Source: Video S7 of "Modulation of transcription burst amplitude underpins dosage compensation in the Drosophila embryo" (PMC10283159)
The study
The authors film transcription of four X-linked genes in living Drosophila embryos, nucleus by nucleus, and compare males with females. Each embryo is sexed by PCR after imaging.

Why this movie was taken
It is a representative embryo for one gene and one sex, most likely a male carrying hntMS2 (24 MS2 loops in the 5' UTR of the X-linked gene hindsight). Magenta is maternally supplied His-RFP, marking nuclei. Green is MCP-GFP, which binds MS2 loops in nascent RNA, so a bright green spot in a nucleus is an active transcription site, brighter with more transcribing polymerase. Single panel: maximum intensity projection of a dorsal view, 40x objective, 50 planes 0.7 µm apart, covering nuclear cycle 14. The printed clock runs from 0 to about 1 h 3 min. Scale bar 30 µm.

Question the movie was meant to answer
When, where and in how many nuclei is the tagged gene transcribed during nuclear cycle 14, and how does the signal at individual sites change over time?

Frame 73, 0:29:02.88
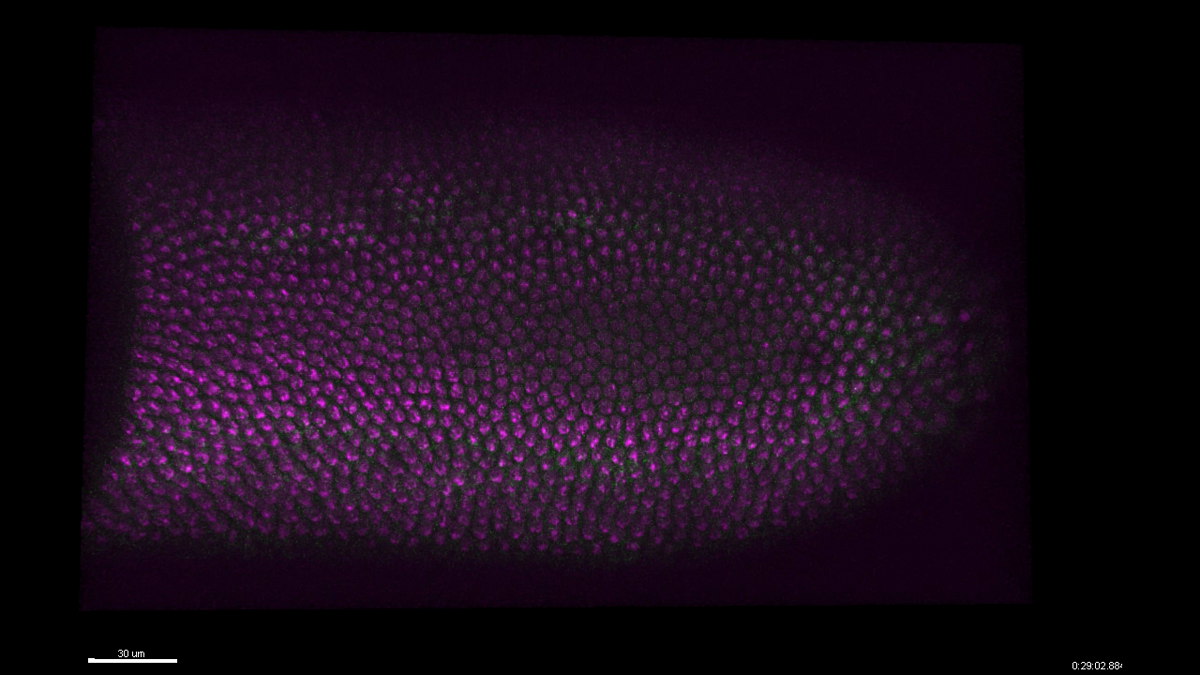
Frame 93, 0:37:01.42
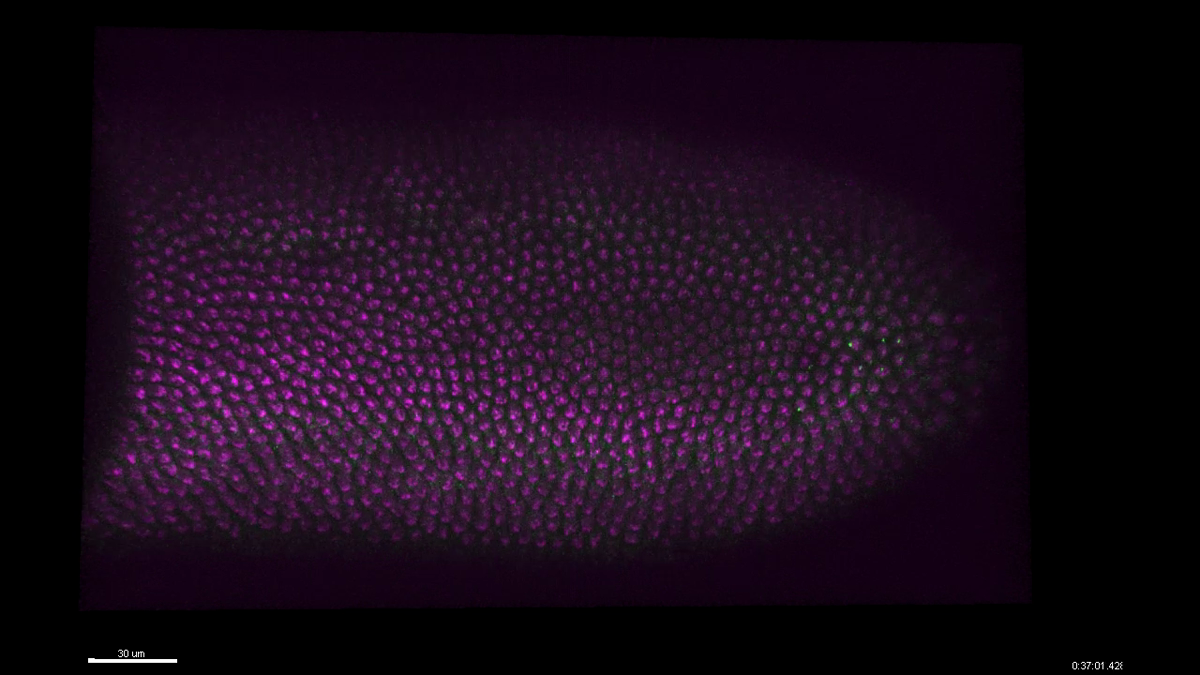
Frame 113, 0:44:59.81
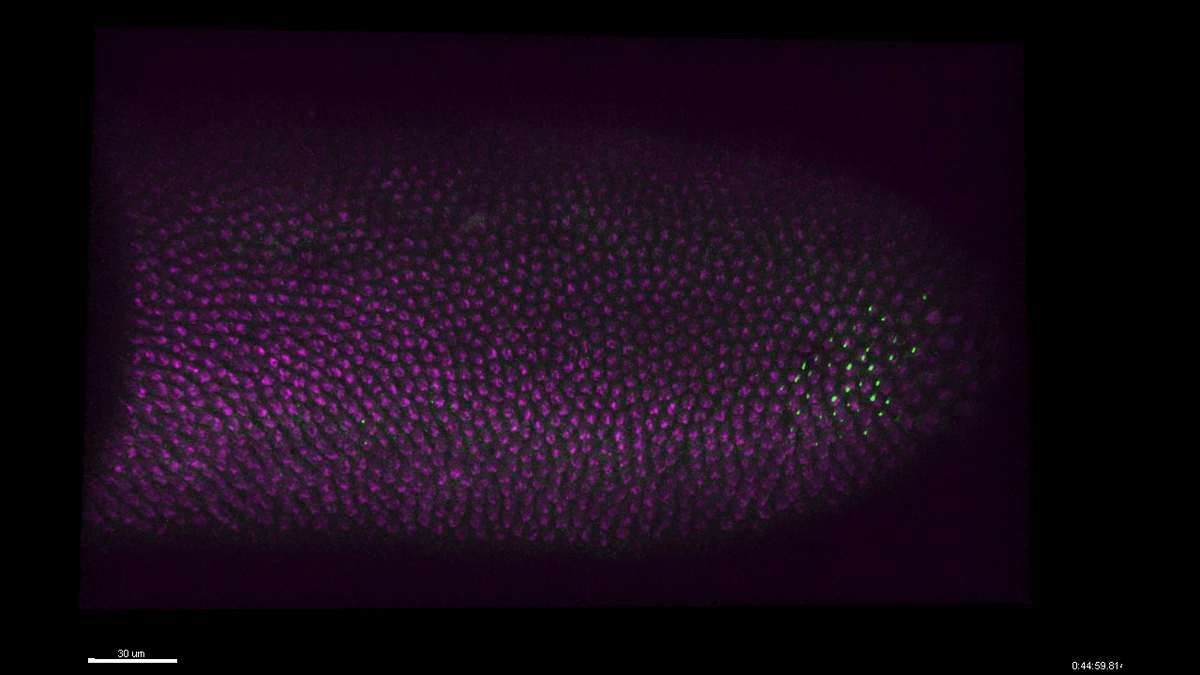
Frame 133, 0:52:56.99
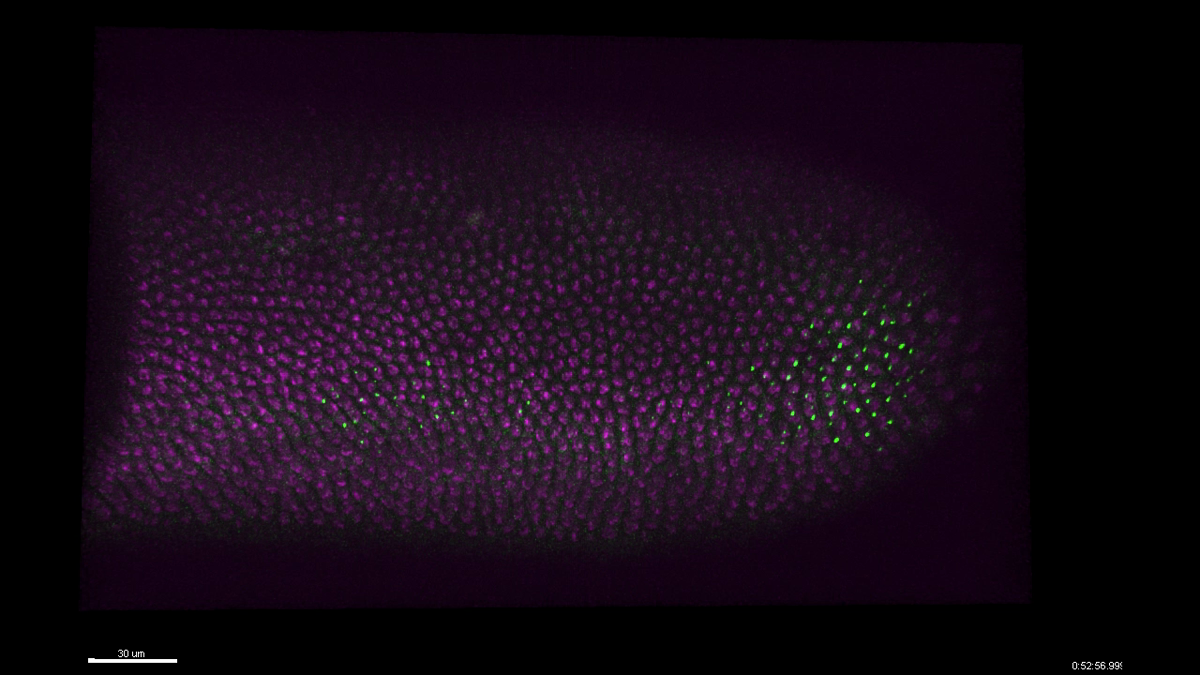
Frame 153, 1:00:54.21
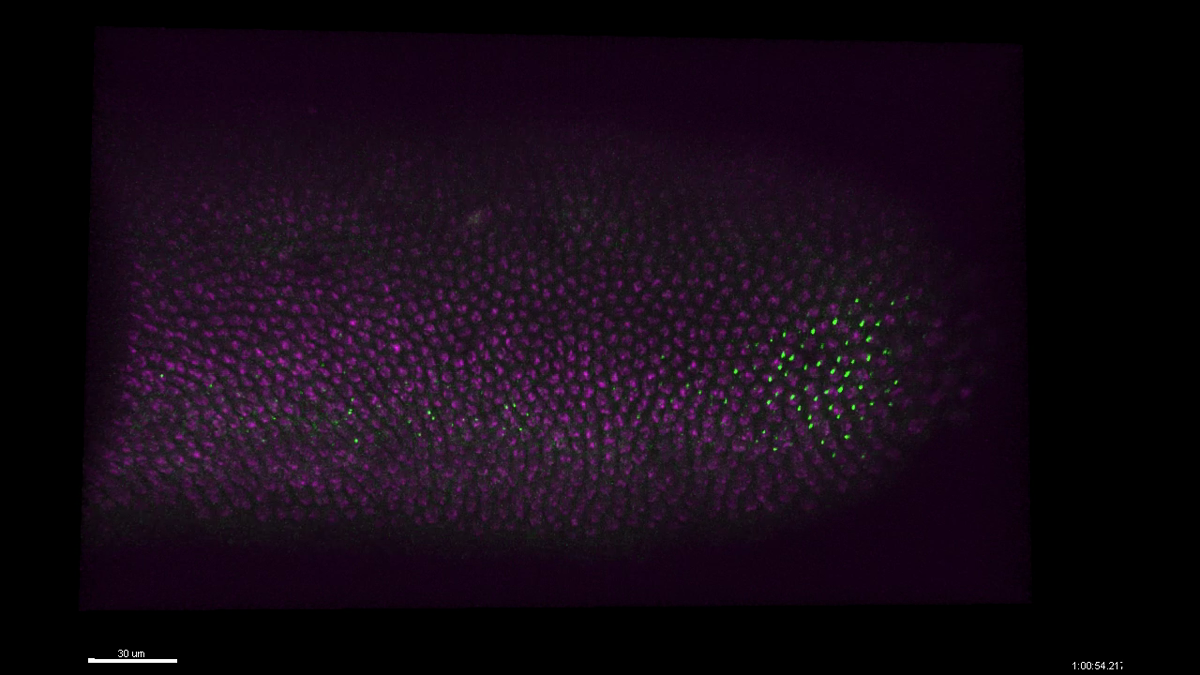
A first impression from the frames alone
One gene starts in two separate domains, about 7 min apart, and the offset is far larger than the lag in mitotic exit. Lasting MCP-GFP sites form near the pole from about 34-35 min, while the stripe gains lasting sites only at about 41-43 min and fills near 50 min. The anaphase wave also reached the polar half first, but the whole field divided within about 2.5 min, so age since mitosis can explain only a minor part of the delay. Polar sites are also mostly brighter and steadier. This suggests separate enhancers or inputs (perhaps terminal signalling at the pole and BMP in the stripe) acting on the same X-linked locus. If so, dosage compensation may need to be measured separately in each domain.

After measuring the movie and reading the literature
Hindsight turns on posteriorly before along the midline
In two living fly embryos (2 of 2 examined) the gene hindsight switched on in a patch near the rear end several minutes before most sites along the middle of the back, although some early midline sites overlap with late patch sites and the delay was shorter in the second embryo.

First, what is missing: nuclei were not tracked individually from anaphase, depth could not be corrected in projections, only two hnt embryos were measured, and no perturbation exists to test cause.

The pattern matches the source paper's hnt panel, and mmc9 shows it too. File order suggests the main movie is male and mmc9 female; I did not verify this.

The observation holds as a shift in populations, not a clean separation. In the main movie, 12 of 59 lasting patch sites begin before the first of 47 stripe sites, and by 45 min 40 of 59 patch sites have begun against 6 of 47 stripe sites. In mmc9, by 45 min the counts are 44 of 74 and 18 of 61, but only 2 of 74 patch sites precede the first stripe site. Correcting each site for local division time leaves 5-8 min in the main movie and 1-5 min in mmc9. Choosing equally bright sites keeps the order; one of the four comparisons (8 against 11 sites) is not significant. Background is not lower over the stripe.

Results against the claim: scaled whole-domain signal in mmc9 differs by only 1-2 min; a low-threshold brightness match there put the stripe first, but with false tracks present; steadiness barely differs. Thus 'about 7 min, far larger than the mitotic lag' fits the main embryo and overstates the second.

The two domains are joined by a wedge. In the main embryo the stripe core tends to start before that wedge (medians 2.8 min apart; 31 and 20 sites), which hints at two starting points, but the support is weak and absent at low threshold in mmc9.

On cause, published fixed embryos show hnt lost at the midline without Zen and broadened particularly centrally without the EGF receptor. Regional inputs are plausible and already suspected; terminal signalling and separate enhancers are untested, and earlier threshold crossing of a single BMP-linked control is not excluded.

The source paper draws both domains, analyses only the posterior for its higher, broader expression, and reports broad onset times. Its dwell-time and burst figures for hnt also cover only the posterior. It does not compare onsets. Hoppe et al. report central half-onsets of 43 and 48.3 min and little head-tail modulation, their onset figure unseen.

I judge this a modest, real timing detail of a known two-part pattern, seen in 2 of 2 embryos. Tracking nuclei in the raw stacks of all six hnt embryos would decide its size.

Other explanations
1. One BMP-responsive control crossing threshold earlier posteriorly (about 30%). For: patch onsets later toward its forward end in main. Against: a central focus that starts before the joining wedge, but only weakly supported. Not excluded.
2. Mitotic age (under 3% as full cause in main): correcting locally takes about 1 min off an offset of 6-9 min; in mmc9 it takes off 0.4-0.7 min at threshold 28.
3. Detection threshold with dimmer stripe sites (about 5% in main, about 10% in mmc9). Matched sites keep the order in three of four corrected comparisons at threshold 28 (p 0.001, 0.004, 0.0009); the fourth, main peak 28-60, keeps the direction at p=0.09. The scaled signal in mmc9 differs by only 1-2 min, so threshold may inflate the offset there.
4. Depth or flattened oval hiding stripe sites (about 5%). Background before onset is not lower; depth itself could not be tested.

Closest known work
NEAREST: PMC7527239 (Hoppe et al. 2020, opened; figures not available). Same: live hntMS2 with loops in the 5' UTR, central and posterior embryo imaged; central half-onset 43 and 48.3 min. Differs: analysed the central region only and reports 'little modulation' of onset along the head-tail axis (apparently within that region, inference). This counts against novelty if it covered the posterior.
PMC4933369 (2016, opened): hnt lost at the midline in zen mutants, broader particularly centrally in egfr mutants; fixed embryos, no timing.
PMC11381920 (2024, keyword read): live BMP signal, one distance from the pole, no hnt.
PMC6945037 (2019, keyword read): lists amnioserosa and midgut primordia as hnt tissues.
Ashe 2000 and Yip 1997, cited by these papers, were not opened and may show the order in fixed embryos.
LEFT AS NEW: the measured patch-to-stripe delay in two embryos.

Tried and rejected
Thresholds of 20 or less: polluted by false early tracks, apparently compression. Mitotic age as full cause: rejected by local correction. Stripe background dimness: rejected. 'Gap and far end fill last' from my first version: narrowed. In main, sites at x below 300 are late (median 57.7 min, 9 sites) and sites between the domains are few (1 site at x 560-640), but mmc9 has one end site at 36.2 min and one wedge site at 34.6 min. 'Steadier': not kept. Sex difference in offset: not claimed, one embryo each, sex only from file order. Searches for hnt enhancers, posterior onset or terminal control found no direct report.

